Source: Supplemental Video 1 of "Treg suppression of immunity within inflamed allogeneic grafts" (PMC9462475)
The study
The authors transplant BALB/c pancreatic islets under the kidney capsule of diabetic B6 mice that lack spleen and lymph nodes (splenectomized LTβR-/-), transfer effector T cells (Teffs) with or without regulatory T cells (Tregs), and film the graft in living, anaesthetised mice by two-photon microscopy.

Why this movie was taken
It shows the graft given Teffs alone, without Tregs, on day 4 after cell transfer. Islets were stained with CellTracker Orange, Teffs come from CFP mice, CD11c+ antigen-presenting cells (APCs) carry YFP from reconstituted bone marrow, and vessel lumens are marked with Evans blue. Display colours labelled in the last frame: islets cyan, CD11c+ APCs blue, Teff tracks red; colours may differ in earlier segments. A title card opens the movie; the first segment is for blood flow and vessels, the second for Teffs, and later views include software-generated surfaces and tracks. Stacks about 50 µm deep and 497 µm wide were taken every 30 s for 30 min; segments may replay the same recording. Scale bar 50 µm.

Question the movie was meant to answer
How do Teffs and CD11c+ APCs behave in the graft, and how do Teffs relate to the APCs and islets?

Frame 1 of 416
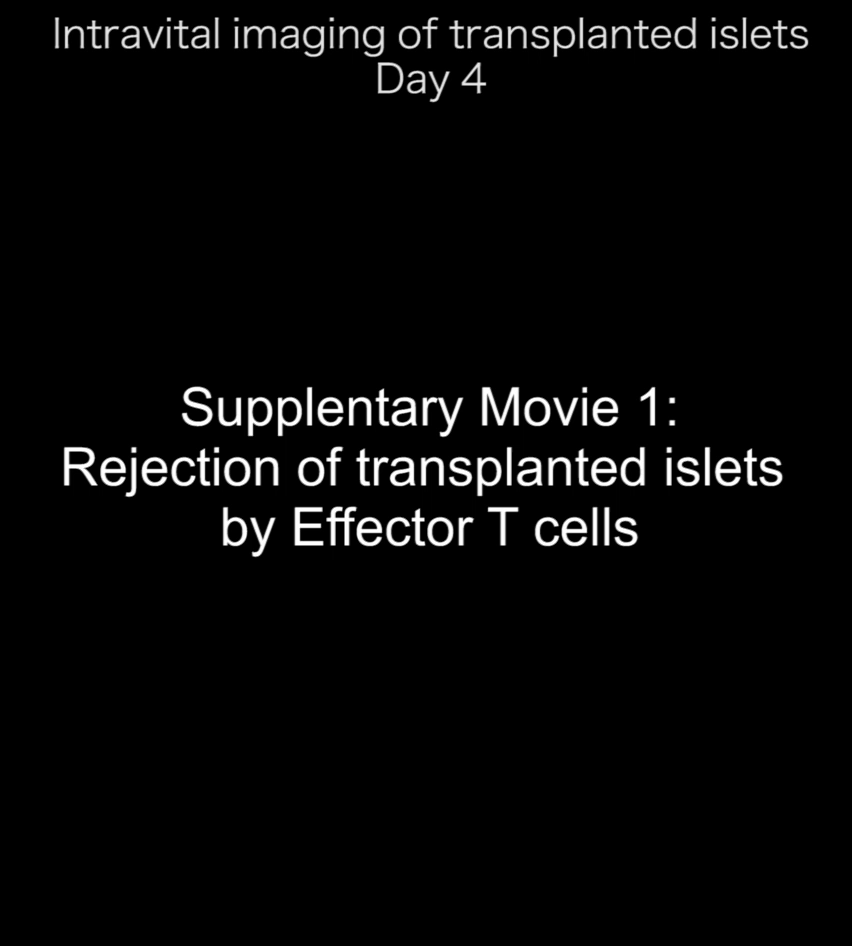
The system is a living allograft under immune attack: BALB/c pancreatic islets, clusters of hormone-secreting endocrine cells, lodged under the kidney capsule of a diabetic B6 mouse. Islets normally sense glucose through a dense capillary bed and release insulin into it. Isolation cuts those vessels, so a graft must reconnect to host blood, and the same vessels can admit leukocytes. Evans blue will mark their lumens.

The donor MHC is foreign to the transferred CFP+ Teffs. In other transplant settings, T cells see it directly on donor cells or as donor peptides displayed by host APCs; here the YFP+ CD11c+ cells come from reconstituted bone marrow and so can serve as local presenters. Because the host lacks spleen and lymph nodes, the usual sites of priming are missing, which puts the weight on encounters within the graft itself. A Teff that recognises antigen typically slows or stops, whereas a searching one keeps crawling, so motility is a readout of engagement.

No cells are visible yet: the title card only sets the time, day 4, and names the process as rejection by Teffs. Without Tregs, nothing transferred restrains them, but whether islets are already damaged remains to be seen.

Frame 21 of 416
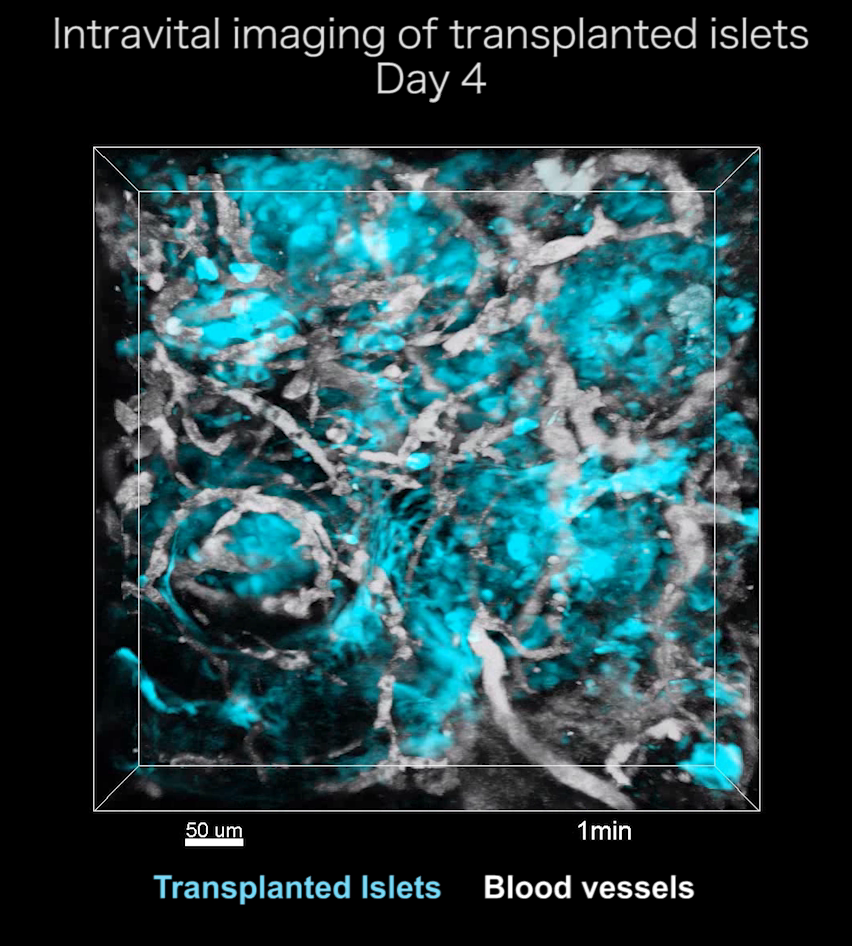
The graft has plugged into the circulation. Evans blue, which binds plasma albumin, fills branching vessels that run between the islets, loop around them and in places cross them, so plasma reaches these lumens. Small dark gaps inside some vessels are probably blood cells excluding the dye, though one time point cannot show flow. One islet sits inside a nearly complete vascular ring. This supply brings the endocrine cells oxygen and glucose and carries insulin away, but it also gives host leukocytes a route to the islet edge. Lumens vary in width, as expected of remodelling or inflamed vessels; this view cannot separate the two.

CellTracker still marks clusters of rounded, packed islet cells, so much donor tissue persists on day 4. Ragged borders and scattered single labelled cells could reflect immune killing, or earlier loss during isolation and engraftment. Wavy strands between islets are probably matrix signal rather than endocrine cells. Teffs and APCs are not displayed yet.

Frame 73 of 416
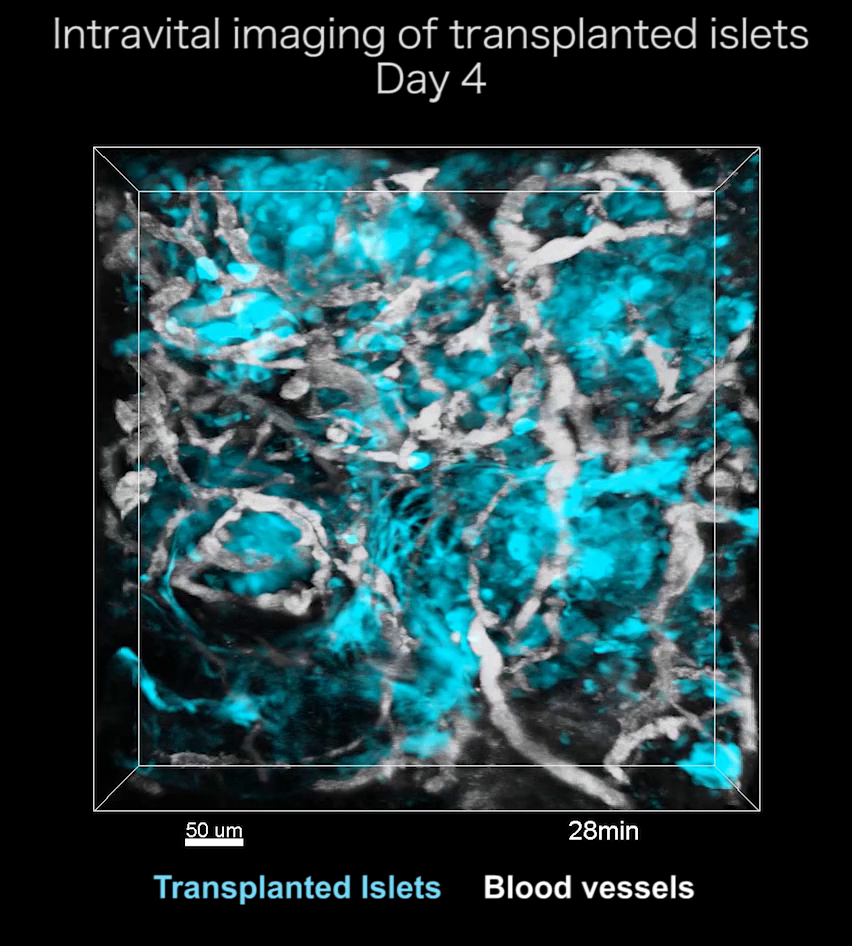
The graft's vessels stay perfused for nearly half an hour, but blood reaches individual capillaries unevenly, while the endocrine tissue holds still. Evans blue keeps filling the main trunks between islets, and its dark gaps and grain change from one time to the next, which suggests blood cells passing through. Stacks at least 30 s apart are too slow to measure their speed or to identify leukocytes that stop on the wall. The space between vessels gains no dye, so gross plasma leakage is not evident, though a slow leak could be missed.

One capillary across a large islet fills at about 3-4 min, empties, fills again at roughly 13-17 and 24-27 min, and is bright once more at 28 min, while the islet cells beside it keep the same pattern. The outer loop around the encircled islet also waxes and wanes before dimming in the last minutes. Different segments mostly switch at different times, so intermittent flow, with lumens alternately filled by plasma and by packed blood cells, is the likelier cause. A few surface patches fade for good, so the tissue has probably also drifted slowly in depth. New vessel growth is too slow to explain any of this.

The islet clusters and several distinctive labelled cells persist in place. Rejection is therefore not dismantling these islets visibly on this timescale, though CellTracker retention does not prove that the cells are healthy.

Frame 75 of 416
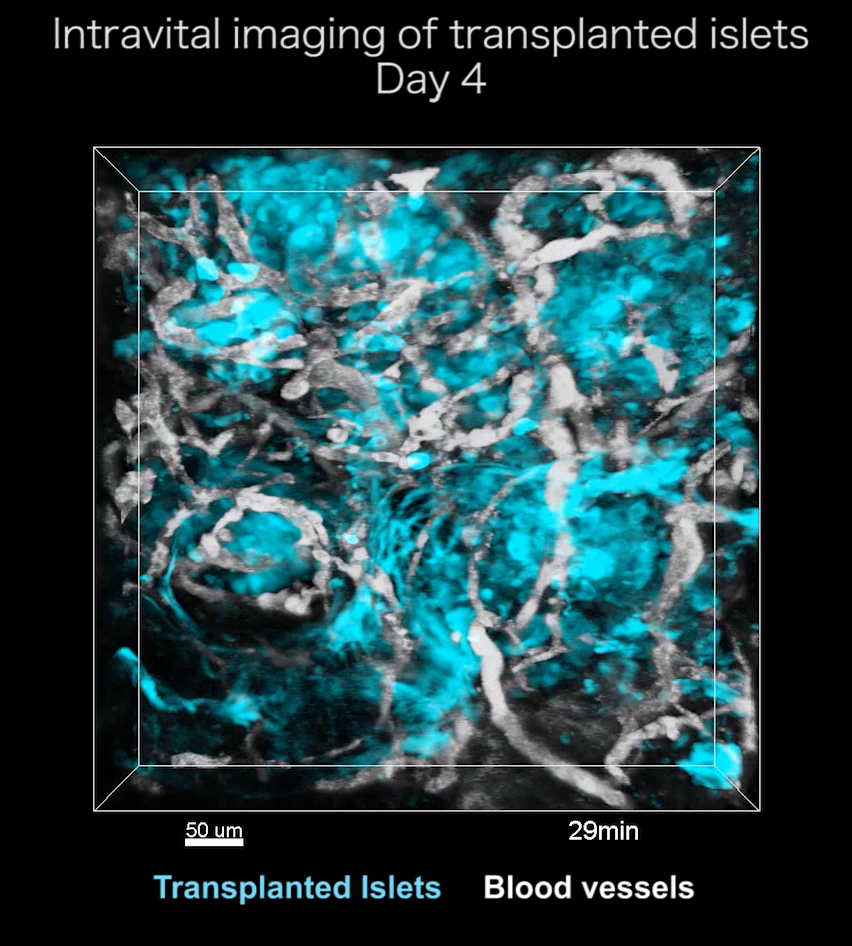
The graft remains perfused and its endocrine tissue holds its arrangement through this last sampling step, under a minute. Evans blue still fills the main trunks, and the two bright labelled cells beside the curved capillary keep their places, as do the islet clusters around them. Killing or shedding of whole islet regions is not visible.

The vessel signal does change, segment by segment. A short, wide segment between islets nearly vanishes, the trunk beside it shows a different pattern of gaps, and the nearby curved capillary reads as more continuous. The lower arc around the encircled islet was already dim and stays so. The trunk had similar gaps shortly before and does not shift sideways, and no dye pools beside it, so it has not been severed. One segment losing dye while another gains it, with the islet cells beside them unchanged, fits plasma and plugs of blood cells alternating in narrow lumens. Breathing or pulse could still move a vessel slightly in depth, but this pattern favours flow.

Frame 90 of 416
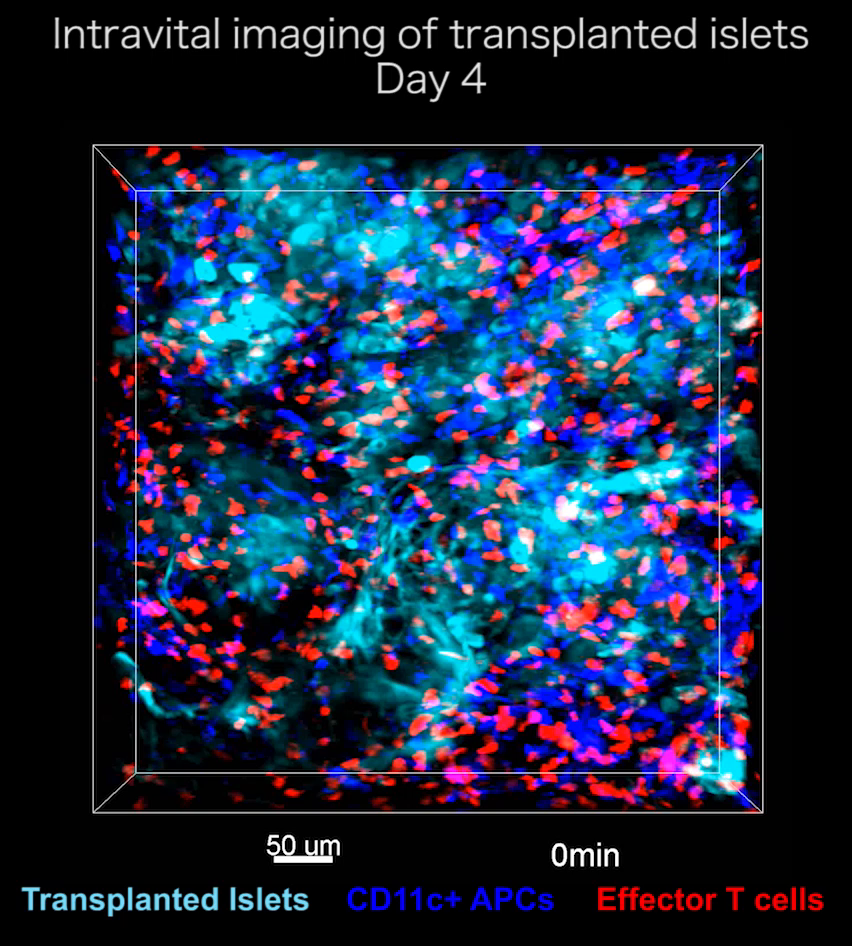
The graft is already heavily infiltrated: CFP+ Teffs are scattered by the hundreds between and over the islets, among a dense population of YFP+ APCs. Their sudden appearance is a change of displayed channels over the same islets with the clock reset, not an influx. They have probably arrived through the perfused vessels and perhaps multiplied locally, since the host has no spleen or lymph nodes.

Teffs and APCs are especially crowded in the islet-poor tissue beside the large vessel, whereas APCs look sparser around the encircled islet. This fits host APCs gathering in the stroma, where they could display donor peptides and retain Teffs. Many Teff and APC signals overlap, but a 50 µm-deep projection can superimpose cells that never touch. The same caution applies to Teffs over islets. Many Teffs are elongated or irregular, as crawling cells often are, but only their movement will separate searching from arrest. Islet clusters persist despite the infiltrate.

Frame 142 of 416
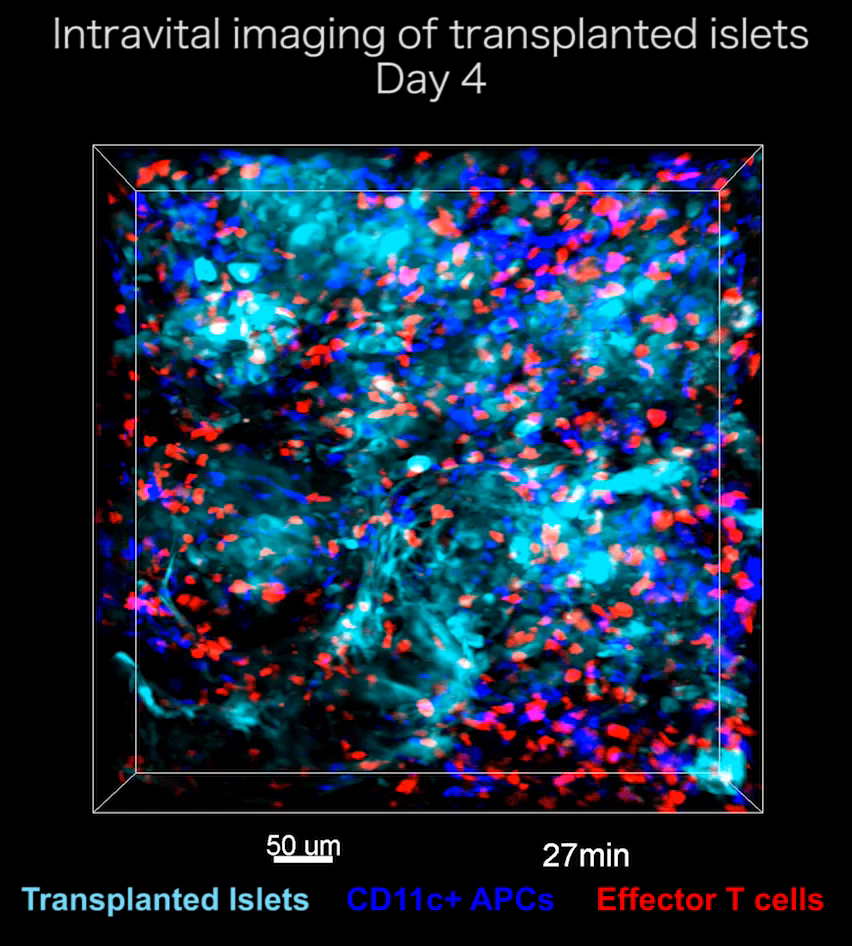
Most Teffs are crawling through the graft rather than parking. Over 27 minutes their arrangement is reshuffled nearly everywhere, while the paired bright islet cells and the oval one near the graft centre hold their places, so tissue drift cannot explain it. Followed every 30 s, Teffs move at a median of about 5 µm/min in the plane, a minimum because depth is ignored. The reshuffling is continuous, with no sign of a wave or a shared direction.

A sizeable minority has stopped. Several dozen Teffs stay within about a cell diameter of one spot for ten minutes or more, far longer than a pause between steps. Similar shares are confined in APC-rich and APC-poor tissue, so APC density does not by itself predict arrest; antigen on islet cells, tight matrix or an exhausted or dying cell could also hold one. Fixed autofluorescence may account for a few.

Teffs still crowd the APC-rich, islet-poor tissue, although its cells rearrange, so local cues probably keep the population there while most members move. The APC pattern also changes, but much more slowly than the Teff pattern, so Teffs do most of the travelling. Teffs keep appearing over islets, yet the clusters persist, so any killing is piecemeal or slower than this recording.

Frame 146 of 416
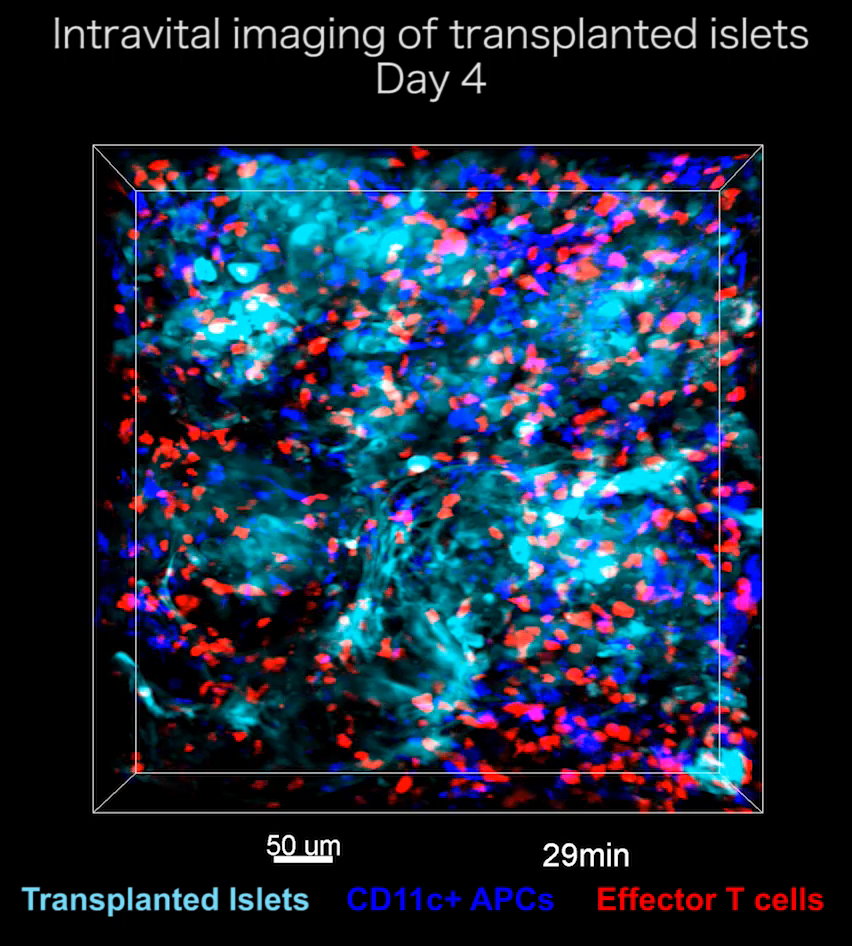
Teffs show mixed motility. Sampled every 30 s, many crawl a cell length or more within two minutes, while some barely move. Below the bright islet that lies beside the elongated labelled strand, one Teff holds its place throughout, and that spot has been continuously Teff-occupied since about 4 min, so this is lasting arrest rather than a pause between steps, unless one cell replaced another there. Antigen recognition could hold it, though a trapped or failing cell would look similar. Another Teff, at the edge of the fibrous arc, advances slowly as its body lengthens, as a polarising, actin-driven T cell would. This supports the earlier reading of mostly mobile Teffs with an arrested minority.

Over that islet, a compact Teff group breaks up and regroups, and by the end Teff signal overlaps more of its brightest labelled cells. Teffs may be sampling donor MHC on islet cells, or simply passing above or below them. The labelled cells beneath keep their positions, so no loss of islet cells is evident. APC patches shift less overall than the Teffs, consistent with a slower network that Teffs move through, though contacts remain unproven in projection.

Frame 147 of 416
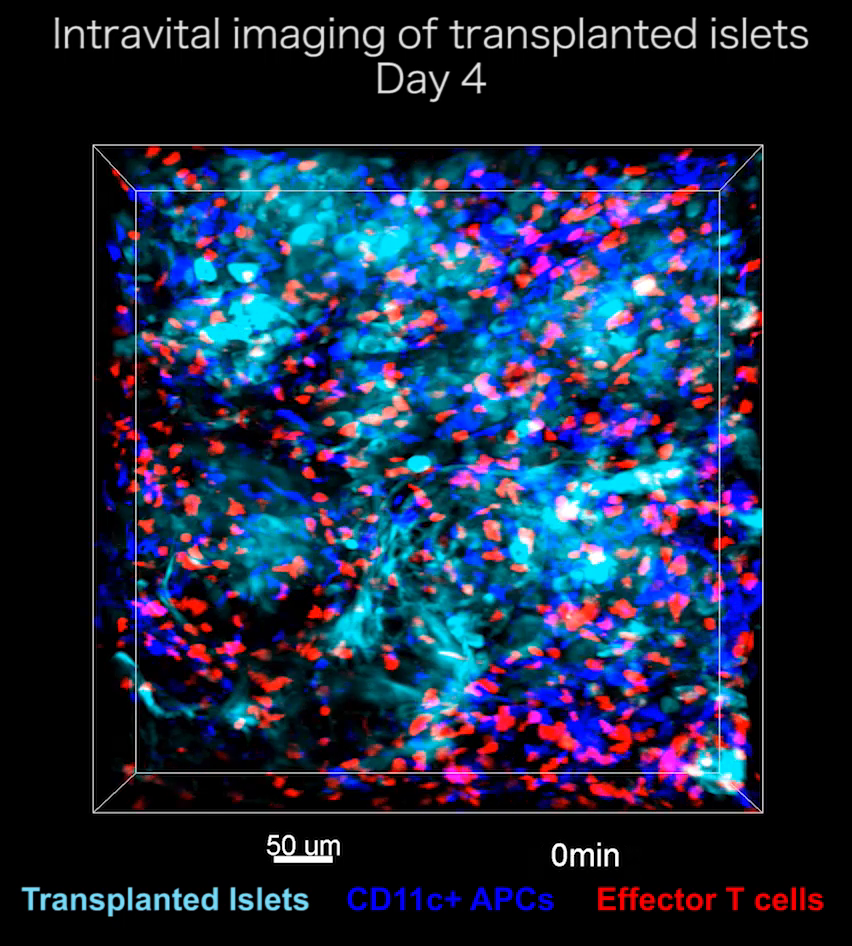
The sudden reshuffling of Teffs and APCs is not a burst of migration: the clock returns from 29 to 0 min over the same islets, so the recording has probably restarted. Read in its true order, this pair compares the graft at the start with the graft half an hour later.

Between those endpoints, the oval labelled cell, the paired bright cells and the fibrous arc keep their form and place, while the Teffs around them are arranged differently. This supports mobile Teffs within a stable islet framework, with no wholesale islet loss in half an hour. Beside the paired cells, more Teffs overlap the islet at 29 min than at 0 min, perhaps through local recruitment, though two endpoints could also catch random traffic. APC signal looks fuller at 0 min, especially over and around the islet below the elongated strand. APCs may have moved, but bleaching or a depth shift could equally explain that loss.

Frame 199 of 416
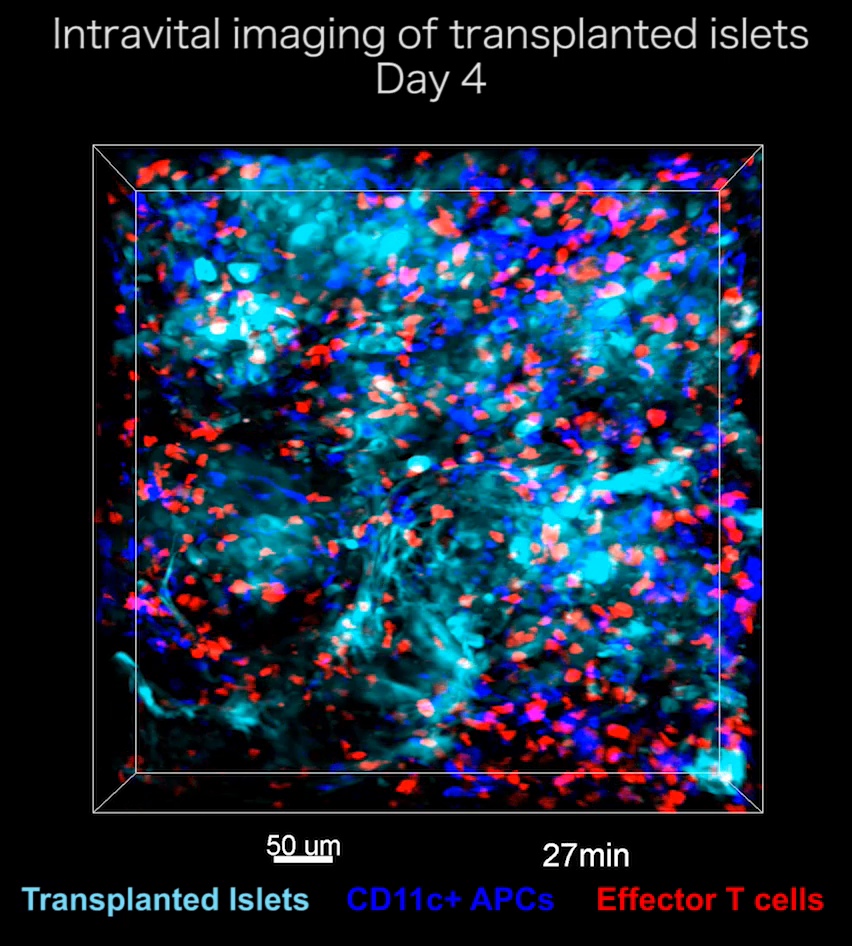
Teffs both pass over islet cells and settle beside or on them. At the islet beneath the elongated strand, Teff signal covers part of one bright rounded donor cell in the first 5 min, leaves it clear from about 5.5 to 11 min, then covers most of it from about 12.5 to 20 min before moving off. An overlap of seven minutes or more is long for a crawling cell, so a Teff may have lingered there, although several could have come in turn or lain at another depth. The donor cell keeps its label and position. At the lower margin of the same islet, one Teff spot stays occupied from about 4 min to the end, the clearest local arrest here. In other settings cytotoxic T cells can add up sublethal hits over several contacts (PMC8410835), so the absence of death in half an hour does not exclude damage. A replay of the same half hour adds no independent evidence.

Over the islet beside the paired bright cells, Teff cover starts rising at about 6-7 min, has about doubled by 9 min, peaks at 22-24 min and then partly eases. Cover over the encircled islet shows no such rise, and over the upper islet on the APC-rich side it falls. Teffs therefore redistribute between islets, perhaps through local recruitment, though chance traffic is possible.

In the APC-rich, islet-poor tissue, a large Teff-APC overlap beside the corner islet disperses by about 14 min while others form, favouring turnover of encounters. APC signal declines by about a quarter, consistent with bleaching, with movement or depth adding local variation.

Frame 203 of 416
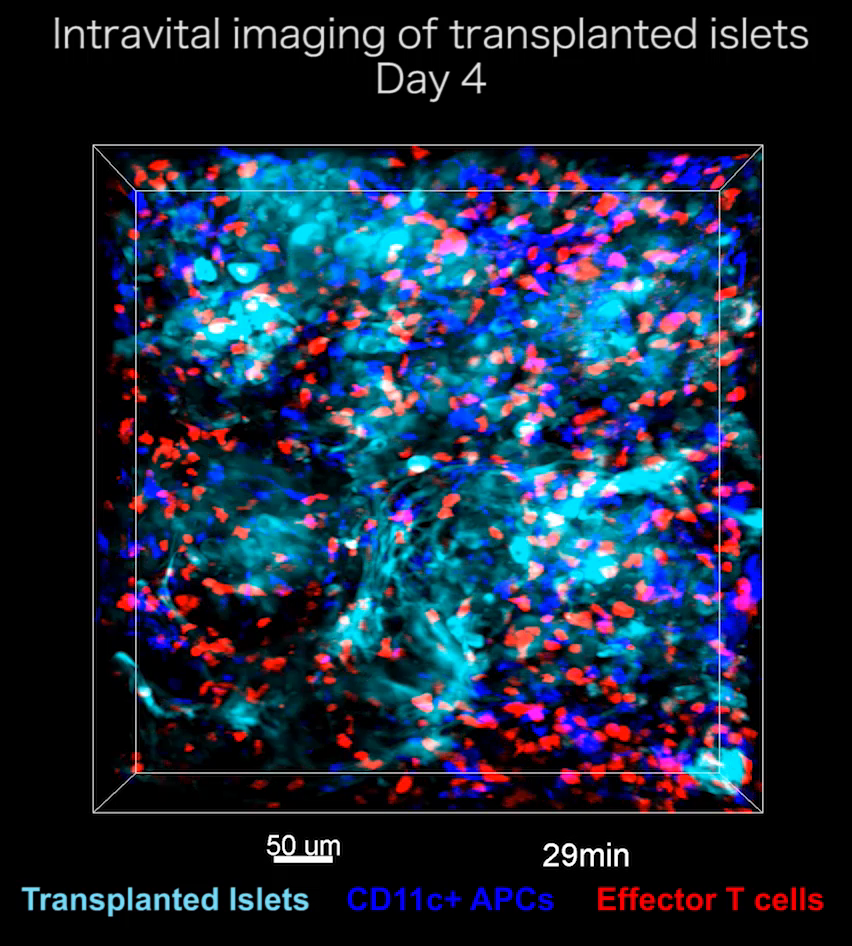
Teffs combine crawling, pairing and local holding across these last two minutes. Next to the islet near the top of the graft, two neighbouring Teff signals draw together and, only in the last samples, read as one broad patch that overlaps APC signal. Close by, a larger Teff patch barely shifts, and it has kept its place for the whole half hour. At roughly 25-30 µm it is wider than one T cell, so it could be a cluster of Teffs or fixed background rather than one arrested cell. T-cell receptor signalling on APCs could hold such cells, but projection cannot prove contact.

Above the elongated strand, a conspicuously rounded Teff body becomes notched, then two-lobed, and by 29 min has separated into two Teffs. Division would give this sequence, but two Teffs had met and merged in projection at this spot about five minutes earlier, and the separation takes only 1-1.5 min. It is therefore probably a pair of Teffs that stayed together for several minutes and then parted, one possible source of apparently stationary, rounded cells.

Over the islet beneath the strand, Teff signal returns to part of the bright donor cell it had left. The donor landmarks persist, so the repeated overlaps still come without visible killing.

